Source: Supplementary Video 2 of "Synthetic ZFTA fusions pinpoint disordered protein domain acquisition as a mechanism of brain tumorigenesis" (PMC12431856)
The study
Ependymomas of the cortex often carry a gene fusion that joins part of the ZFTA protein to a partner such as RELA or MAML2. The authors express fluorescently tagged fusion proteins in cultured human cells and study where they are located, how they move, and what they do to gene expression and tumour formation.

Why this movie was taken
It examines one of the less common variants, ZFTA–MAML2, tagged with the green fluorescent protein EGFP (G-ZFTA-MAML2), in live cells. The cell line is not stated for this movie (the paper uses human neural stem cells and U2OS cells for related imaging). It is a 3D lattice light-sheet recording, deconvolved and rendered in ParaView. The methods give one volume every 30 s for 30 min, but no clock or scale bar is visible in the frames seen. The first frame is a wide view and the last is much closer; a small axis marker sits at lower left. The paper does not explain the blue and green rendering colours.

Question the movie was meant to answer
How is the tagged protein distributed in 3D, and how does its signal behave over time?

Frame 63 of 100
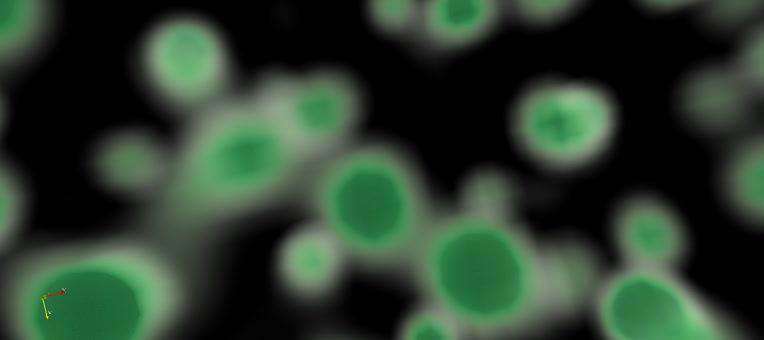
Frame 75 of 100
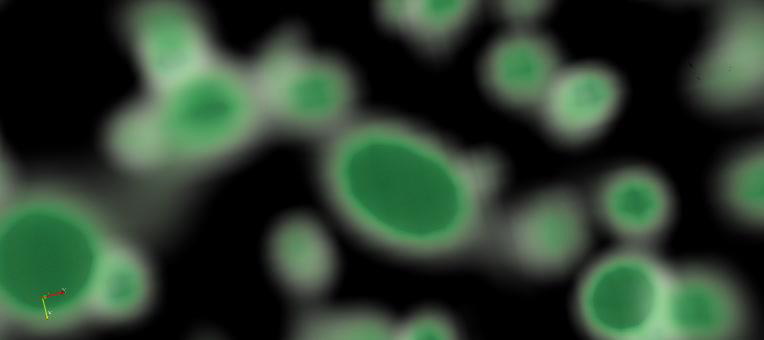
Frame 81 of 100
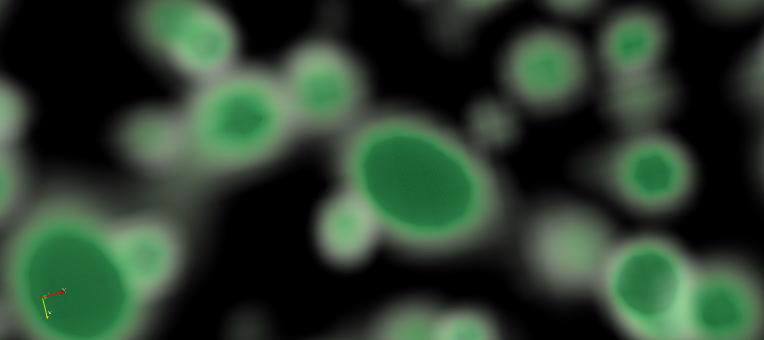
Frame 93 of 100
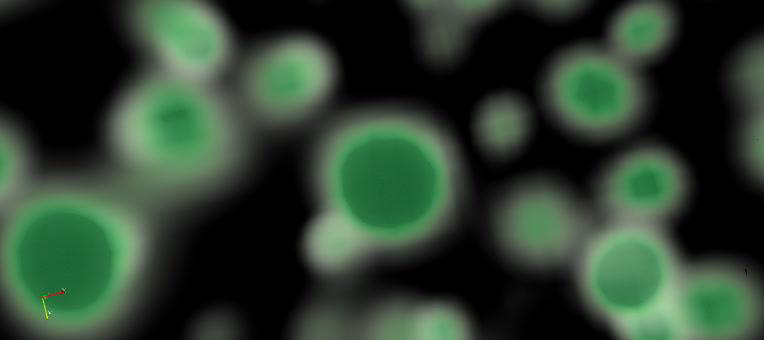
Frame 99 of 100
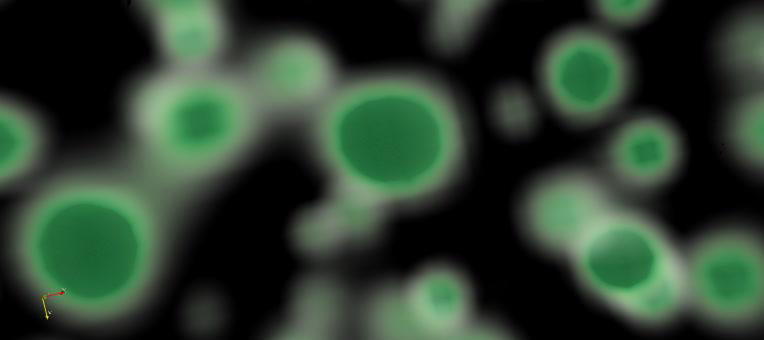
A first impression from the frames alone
One complete coalescence, rounding over about four volume steps and then partly losing roundness. Two separate cores at frame 63 are one waisted body from frame 69 (seen at 71), a smooth ellipse at 75, nearly round at 93 and slightly oval again at 99. The notes give a length-to-width ratio of 2.3, 1.5, 1.4, 1.25, 1.05 and 1.17, with no steady loss of estimated volume. The fast waist filling followed by slow rounding is as expected for a viscous drop driven by surface tension, possibly resisted by chromatin. The absolute pace is unknown because volumes may have been skipped. It is worth a second look because one event can give the ratio of viscosity to surface tension for a rarer fusion variant.

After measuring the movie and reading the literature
Two droplets look joined, part, then merge
In one cell nucleus two droplets of a brain-tumour fusion protein appear to merge and round up, as the authors already report, but the same pair had looked just as joined seven recorded steps earlier and had come apart again.

What could not be tested comes first. The film is a colour rendering, so depth, 3D shape and total fluorescence of the two droplets before and after joining cannot be measured. Those tests would decide the matter.

The observation itself holds, for one pair in one nucleus. The rendering shows a new volume every six frames. Two cores at frame 63 become one body at frame 69, and its length-to-width ratio goes 2.24, 1.52, 1.40, 1.24, 1.05, 1.17, as the first reader wrote. No second core reappears in six volumes. The final projected area agrees with a sphere holding both frame-63 parents, but is 15-18% too large if the parents are taken from frame 57. The last rise in ratio is not a loss of roundness, because unfused droplets vary as much.

One finding cuts against 'one complete coalescence'. At frames 27-32 the same pair already looked like one waisted body, and at frame 33 it was two droplets. The early bridge is as strong as that at frame 69: cores connect at a colour cut of 0.31-0.37, against 0.35 at frame 69 and about 0.8 at frame 33. Shrinking the later frames to the early size does not create a join, so the small view is not the cause. A neighbouring pair joined at frame 45 and was apart at 51. So 2 of 3 joined looks that I measured reversed, and 1 lasted. The reversals may be real contact or optical overlap: the droplets are about 0.3-0.5 um across by the figure's scale bar, and the light sheet is 1.05 um thick.

I still favour a real merger at frame 69, at about 75%, because of the sustained, progressive rounding. Surface tension as the driver and chromatin as a brake are inference. The proposed viscosity ratio should not be drawn from one blurred event on an unproven clock.

The other movie, of ZFTA-RELA, shows a similar joining into a more angular body.

The paper reports the result: the video is titled as a condensate fusion event, and Fig. 6e shows a merging pair in U2OS cells. I could not prove it is this pair. Published YAP-MAML2 droplets fuse within seconds, over 14 events; a fit here gives about 50 s at an assumed 30 s per step, n=1.

Verdict: real, already in the source paper and ordinary in kind. What is left is a weak lead, that droplets may touch and part before they merge, which needs the raw volumes.

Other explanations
1. Depth overlap or end-on rotation without fusion, about 20%. FOR: 2 of 3 joined looks came apart; poor axial resolution; axially stacked blur could also enlarge the area. AGAINST: no second core over 6 volumes and gradual rounding; area exceeds the larger parent.
2. Real fusion at frame 27 followed by fission at 33 and re-fusion at 69 (about 15%; compatible with the best explanation for frame 69). FOR: connection cut 0.31-0.37 equals that at 69, robust to zoom control. AGAINST: the low-resolution view gives only 274-865 px for the body, separation within one step, and optical overlap looks the same.
3. Ripening (one shrinks, other grows): under 3%; both cores are large at frame 63 and both lie inside the waisted body.
4. Skipped volumes: cannot be excluded. Fig. 6e panels at 150 and 330 s resemble frames 63 and 99 (6 steps = 180 s at 30 s), but the 60 s panel does not fit (pair angle about 48 degrees against 11 at frame 45), so the clock and the identity of the event remain unproven.

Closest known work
Nearest: PMC12431856 (source, opened in passages and figures): same protein, same kind of event, reported; no kinetics found.
PMC10873646 (opened in passages): YAP-MAML2 condensates, 14 fusion events, dumbbell to sphere, single-exponential aspect ratio, within seconds, 1.8 +/- 0.4 s/um. Same analysis, related fusion protein; here n=1, apparent tau about 50 s under an assumed 30 s step.
PMC8988007 (opened in passages): tethered telomere condensates rarely coalesce; DNA slows droplet fusion about tenfold in vitro.
PMC8613291 (opened in passages): modelled chromatin barrier to nucleolar coalescence.
PMC12254321 (opened in passages): condensate coarsening and coalescence in U2OS nuclei.
Abstract only, not opened: PMC8514506, PMC11574006, PMC11788481.
Left as new: only the join-and-part before the merger (2 of 3 joins reversed), not found in the passages read or in two searches aimed at it.

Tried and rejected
Dating the film by Fig. 6e: no single assignment fits all four panels. The 1.05 to 1.17 change as loss of roundness: within noise of unfused bodies. Zoom as a frozen volume: rejected. Early join as a low-resolution artefact: rejected by the shrinking control, though microscope blur is not excluded. Fluorescence conservation: not testable in this rendering. Full-resolution registration timed out after two pairs and was replaced by a check. Registration across 37>39 and later volumes only reaches r about 0.76-0.83, so camera and content cannot be separated there.

